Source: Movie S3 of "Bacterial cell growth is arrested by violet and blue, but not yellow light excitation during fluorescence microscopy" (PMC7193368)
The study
The authors test how the light used for fluorescence microscopy (violet, blue, green or white) affects live bacteria, comparing excitation conditions in Bacillus subtilis, Escherichia coli and Caulobacter crescentus.

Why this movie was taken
It is one of two movies with the same caption (S2 and S3) showing B. subtilis strain PG26 under CFP imaging. PG26 carries a lacO array near the chromosome origin and expresses LacI-CFP, which labels origins. Cells lie on an agarose pad containing growth medium. Every 10 s they received a 100 ms exposure to a 445 nm laser (12 mW at the image plane according to the text), followed two seconds later by a bright field image. Only the bright field images are shown, in a single grey panel, so the CFP signal is not visible. There are 91 frames; if each is one 10 s time point, they span about 15 min. Playback is 20 frames per second. No clock or scale bar is visible in the first and last frames.

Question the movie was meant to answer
How do the cells behave, in growth and appearance, while being imaged repeatedly with 445 nm light?

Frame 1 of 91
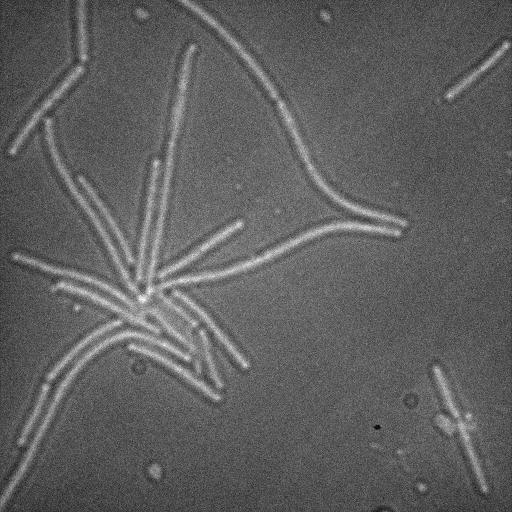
These are *Bacillus subtilis* rods growing on nutrient agarose, and each is a turgid cytoplasm held in shape by a thick peptidoglycan wall. A rod normally elongates by inserting new wall along its cylinder while turgor stretches it, then builds a septum at midcell. Daughters often stay joined in chains until autolysins cut the shared wall. Respiration and the proton motive force supply much of the energy for this growth. The useful benchmark is this very field: the authors' companion bright field movie (S1) shows the same cells, shorter and therefore earlier, lengthening steadily by about 2 to 6 percent in 12 minutes. Growth here is slow, but measurable in the long rods and chains.

The experiment asks whether repeated 445 nm pulses disturb that growth. Blue light can excite flavins and porphyrins, producing reactive oxygen that could damage respiratory enzymes, membranes or DNA; LacI-CFP also absorbs it and might contribute.

At the start the population looks structurally sound. Most cells are smooth, even in width and uniformly refractile, as expected of intact, dense cytoplasm, with no clear ghosts or bulging walls. Long rods or chains, some kinked or notched at probable division sites, and the cluster of rods fanning from a shared centre fit that recent growth and incomplete separation. Bright field does not resolve most septa, and one frame cannot show whether the cells are still elongating.

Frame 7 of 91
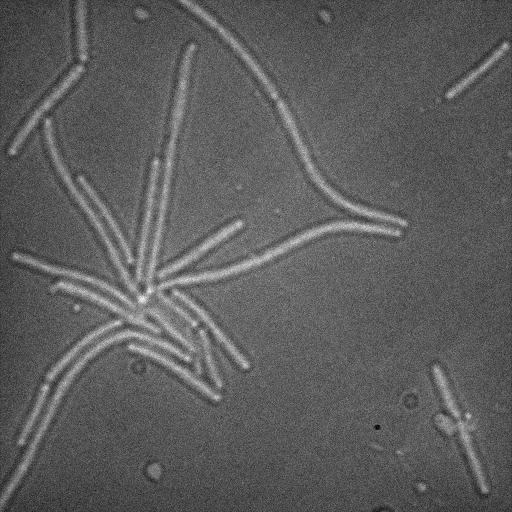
The rods show no elongation over this first minute, about six light pulses, while their envelopes stay intact. At the pace these cells kept under bright field alone, each would lengthen by only 0.2 to 0.5 percent in this time. That is too little to see in a short rod, and only just enough to notice at the tips of the paired chains, which had been advancing fastest. Those tips, the free poles of the fanning cluster and the ends of the straight joined pair hold their positions. The isolated rod looks slightly shorter, but focus changes at the same time, so that is not safe evidence of contraction.

Growth may already be slow or stalled, perhaps because photochemistry has impaired respiration or wall synthesis, but one minute is too short to decide. A cold or poor pad is an unlikely explanation, since the same cells were growing on it earlier.

The cells keep their even width and dense cytoplasm, and none lyses or bulges. Any early injury has not breached the wall or emptied the cytoplasm, although bright field cannot report membrane potential or metabolism.

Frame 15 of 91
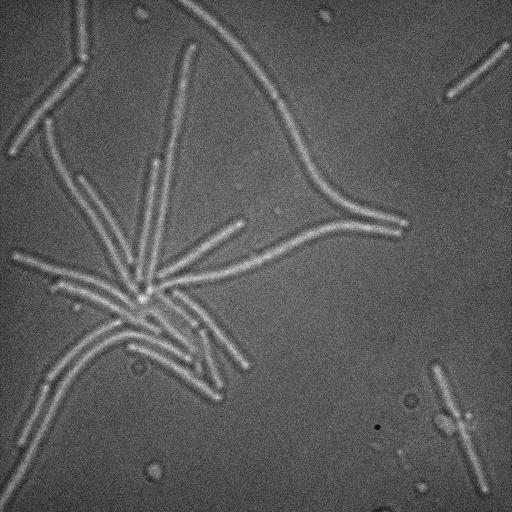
The cells still do not elongate, and the case for a stall is now stronger. At a little over two minutes (about 15 pulses), their earlier pace under bright field predicts roughly 0.5 to 1 percent added length. The paired chains give the best test, because their long arms added together carry the tips forward fastest. At that pace the tips would have advanced by about a quarter of a cell width or more, yet they have barely moved. The long joined pair, clear of the cluster, and the fan's free poles also keep their places, so neither crowding nor one stuck chain explains it.

Net envelope expansion has therefore fallen below the rate these cells recently sustained, probably because wall synthesis or the energy supply behind it is limited. Light is the obvious difference from the earlier movie. The switch itself was not filmed, though, so an event between the two recordings remains possible.

Rod width, smooth outlines and refractility persist, so the cells have arrested without visible lysis or gross loss of cytoplasm. The isolated rod has shortened by up to 4 percent, partly or wholly as focus settled.

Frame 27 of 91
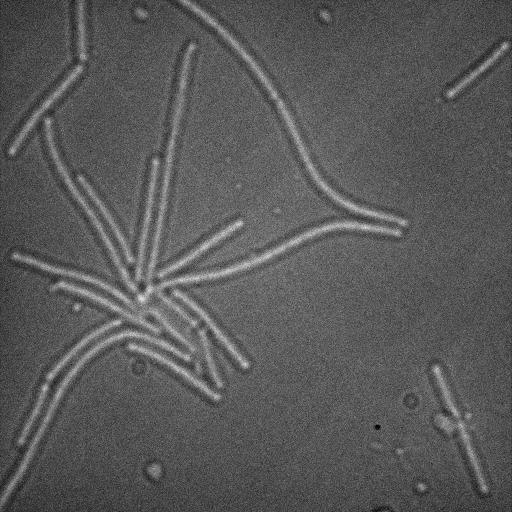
The cells remain arrested, with neither recovery nor collapse. After just over four minutes and about 27 light exposures, their earlier pace predicts roughly 1 to 2 percent added length. Yet the straight joined pair, with two free poles and no neighbours pressing on it, keeps its length within half a percent, and the fan and paired chain tips keep their arrangement. Crowding therefore cannot explain the stall, because unobstructed cells are just as static. No new constriction or separation of daughters is visible either.

The rods show no clear contraction in this interval. A sudden large loss of turgor should let the stretched wall relax and the cell contract, so the envelope probably still holds much of its pressure. That fits a block in wall synthesis or its energy supply better than gross membrane rupture, though a partial fall in membrane potential would be invisible here. Slow adaptation to the pad is a poor alternative, because these cells had already been growing on it.

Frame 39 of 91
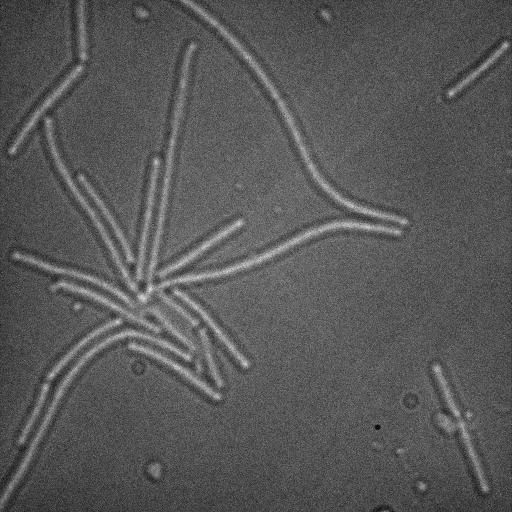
The arrest continues across the whole population. By just over six minutes and about 39 light exposures, the cells' earlier pace predicts roughly 1 to 3 percent added length. Yet the straight joined pair, the kinked pair and the fan rods all stay within about half a percent of their starting length. The paired chain tips, which should by now have advanced by most of a cell width, have not moved forward. No rod visibly divides, bends further or lyses, and the slight change in edge contrast looks like focus drift rather than cytoplasmic loss.

The missing elongation helps narrow the cause. In *B. subtilis*, DNA damage induces the division inhibitor YneA, but those cells keep lengthening [PMC6051672]. A division checkpoint alone therefore cannot explain these cells. A broader limit on energy supply, biosynthesis or wall insertion fits better, and its uniformity across short rods and long chains suggests a shared cause. Light is the leading candidate, since the same pad supported growth in the earlier bright field movie.

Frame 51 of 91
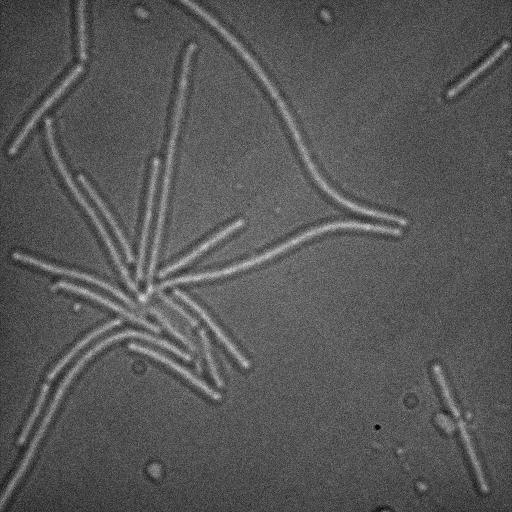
The cells remain arrested, with no sign of escape after about 51 light exposures. By a little over eight minutes, their earlier pace predicts roughly 1.5 to 4 percent added length. Yet the straight joined pair, the fan's free poles and the paired chain tips remain in place. The two rods of the kinked pair also keep their angle, so daughter separation shows no progress.

The persistence makes a brief pause less likely, and a lag on the pad does not fit cells that had been growing there.

The intact rods add a limited clue about energy. In *B. subtilis*, the proton motive force keeps the wall acidic and its autolysins restrained, and uncoupling can release them and cause lysis over an hour or two [PMC4729933]. No cell here thins, fades or bursts, so the wall is not being visibly degraded. Partial or even complete depolarization could still underlie the arrest, because lysis may simply come later.

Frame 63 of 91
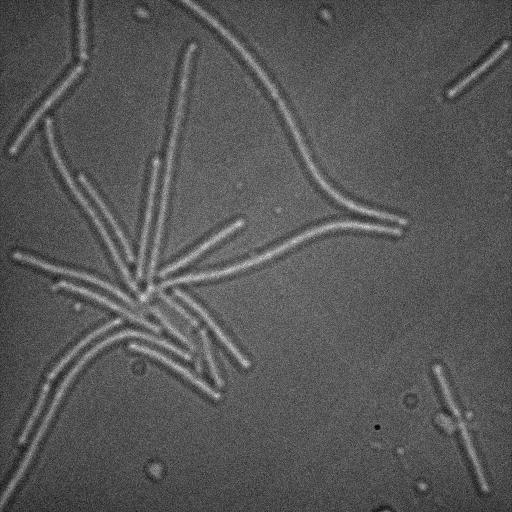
The cells remain arrested, and the limit on any residual growth is now tight. By a little over ten minutes and about 63 light exposures, their earlier pace predicts 2 to 5 percent added length. Instead, the straight joined pair is unchanged within a quarter of a percent and no measured rod has gained. Any remaining growth is therefore at least several-fold slower than under bright field alone, so the cells have essentially stopped rather than merely slowed.

Material already in the cells is not visibly sustaining a last burst of envelope expansion. Growth that was steady earlier is missing from the first minutes here, which favours a quick block in energy supply or wall insertion over gradual dilution of a damaged component. The changeover fell outside both recordings, so its speed is a guess. The rods remain dense and unlysed. Their nearly steady length argues against a large turgor collapse so far.

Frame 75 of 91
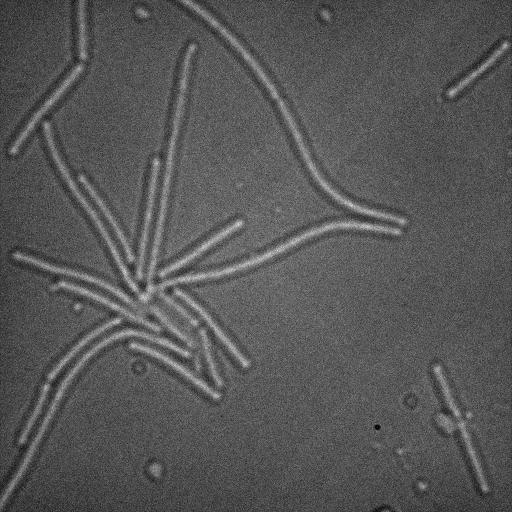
Two cells now begin to shorten, while the rest of the population remains arrested. From about 12 minutes, the longest upper fan rod draws its outer pole inward and slightly sideways, along the side of the kinked pair it touches. The curved chain beside the cluster starts to pull back its inner end at almost the same moment. Each pole moves by about half a cell width within 30 seconds, after more than ten minutes in which it hardly moved, and mostly along the rod axis. That makes active sliding or settling on the pad unlikely. A first loss of turgor, letting the stretched wall recoil, is the better guess.

Elsewhere nothing grows. After about 75 exposures, the earlier pace predicts 2 to 6 percent added length, but the straight joined pair and the fan's other rods have gained none, and the tips of the paired chains have slipped back by only a small fraction of a cell width.

The rods still look dense and unlysed, but intact shape does not show viability. A stiff wall can preserve a metabolically inactive cell for some time, so reversible arrest and cell death remain indistinguishable.

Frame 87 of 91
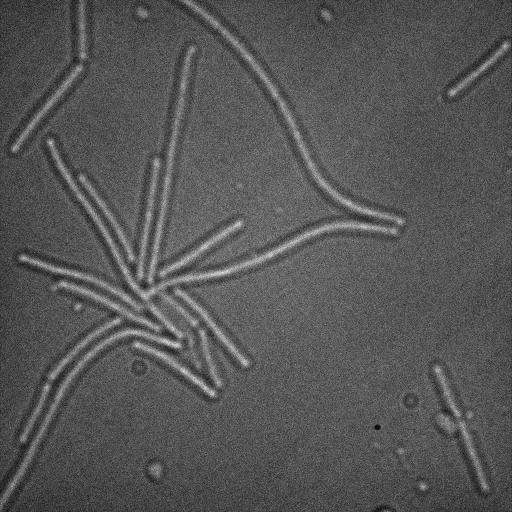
Contraction now spreads to much of the population, one cell at a time, probably through loss of turgor. Between about 12.5 and 14.3 minutes, the longest upper fan rod keeps pulling its outer pole inward, partly in sudden steps, and frees itself from the kinked pair. A neighbouring fan rod retracts by 4 to 5 percent within about 30 seconds. The free rod at the base of the fan shortens by about 7 percent, drawing in both ends, while the curved chain beside it withdraws its end into the cluster. The two paired chain tips slip back together by about 2 percent of their arm, and the free pole of the kinked pair retracts by about 3 percent. The isolated rod, the straight joined pair and several short fan rods hold their length to within about 1 percent.

In *B. subtilis*, turgor stretches the wall elastically, so losing ions and water lets it recoil without being digested. Light damage to membranes could cause that leak; a drying pad could too, but should shrink neighbours together. The shrunken cells remain refractile and unburst, so most of the cytoplasm probably stays inside. Shrinkage after arrest makes injury much likelier than a harmless pause, at least in these cells.

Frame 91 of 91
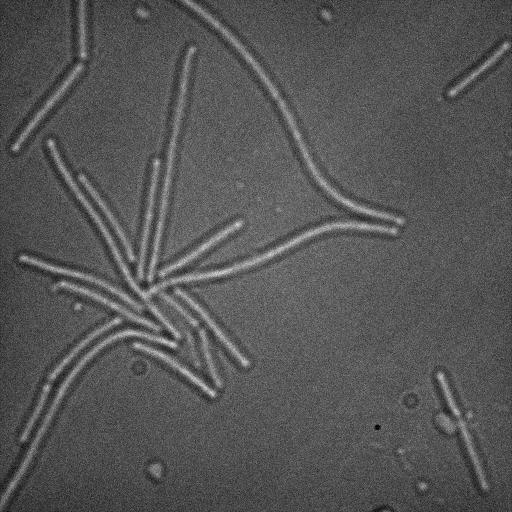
Turgor loss is probably reaching still more cells, each at its own moment. Over the last 40 seconds, in the straight joined pair away from the fan, one rod draws its free pole steadily toward the junction and loses about 13 percent of its length, after staying constant for 14 minutes. Its attached sister changes by only 1 to 2 percent. The curved chain's end retracts further within the cluster, and the short joined rod beside that chain shortens by about 3 percent. The isolated rod still holds its length, and the paired chain tips stay where their earlier retraction left them.

Joined sisters share nearly the same medium, so their different responses argue against a drying pad. Each probably has its own membrane behind a completed septum, allowing one to leak ions and water while the other stays pressurised. Tens of seconds suits elastic recoil better than wall digestion, and the contracted rods remain refractile and unburst.

After about 15 minutes and 91 exposures, the cells have shown no growth, and many have shrunk. Cumulative photodamage to membranes is the most plausible cause, but no dye or probe here reports membrane state, and intact outlines do not establish survival.

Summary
*B. subtilis* grows by inserting new wall along its cylinder while turgor stretches it, so rod length reports both wall synthesis and internal pressure. The same cells, filmed earlier under bright field alone (Movie S1), lengthened by about 2 to 6 percent in 12 minutes. In this movie they showed no elongation from the first minutes: at ten minutes the straight joined pair was unchanged within a quarter of a percent. No cell visibly divided, bulged or burst.

From about 12 minutes, cells contracted one after another. The longest upper fan rod and the curved chain began. By 14.3 minutes the neighbouring fan rod, the rod at the base of the fan, both paired chain tips and the free pole of the kinked pair had drawn in, by about 2 to 8 percent. In the last 40 seconds one rod of the straight joined pair lost about 13 percent. The isolated rod and several short fan rods changed little over this late period. Falling turgor and elastic wall recoil probably explain this, since refractility and outlines persisted.

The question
Under repeated 445 nm imaging the cells did not detectably grow, and many shrank near the end while looking otherwise intact. Frames 1, 15, 51 and 63 show the arrest, and frames 75, 87 and 91 the contraction. This movie alone cannot assign the cause, but the companion movies make light the likely one. The same field grew before laser imaging, so a cold pad or lag is a poor explanation. Another field grew by about 2 to 9 percent in 12 minutes under 514 nm imaging (S4), then under 445 nm imaging (S2) showed almost no growth and later contraction. The gap between paired movies was not filmed, and the pad was older in the second, so ageing is not fully excluded. Viability and recovery cannot be judged from intact outlines.

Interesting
First, joined sisters responded differently: one contracted by about 13 percent while the other barely changed. They may be separate membrane compartments that lose turgor independently. I am fairly sure of the difference and only moderately sure of the cause. A membrane stain, a voltage dye and propidium iodide would show septa, depolarization and permeability.

Second, the upper fan rod's bent outer part straightened as it retracted from the kinked pair, whereas the curved chain stayed bent. The first bend may have been elastic and held by contact or adhesion, the second fixed by wall growth or anchoring. The straightening is clear, but the explanation is a guess. Osmotic shock of unilluminated bent cells, with wall labelling, would test it.

Third, arrest preceded contraction by at least ten minutes. Growth machinery or energy supply may fail before membrane integrity. Cells lacking the blue light receptor YtvA (S6) also failed to grow at 445 nm and later shrank, many by 12 to 14 percent, after roughly 70 to 100 exposures. Sensing light through YtvA is therefore not needed, which favours direct photochemical damage; I have moderate confidence in that. A dose series, LacI-CFP-free cells and continuous filming across the switch to laser light would test it.

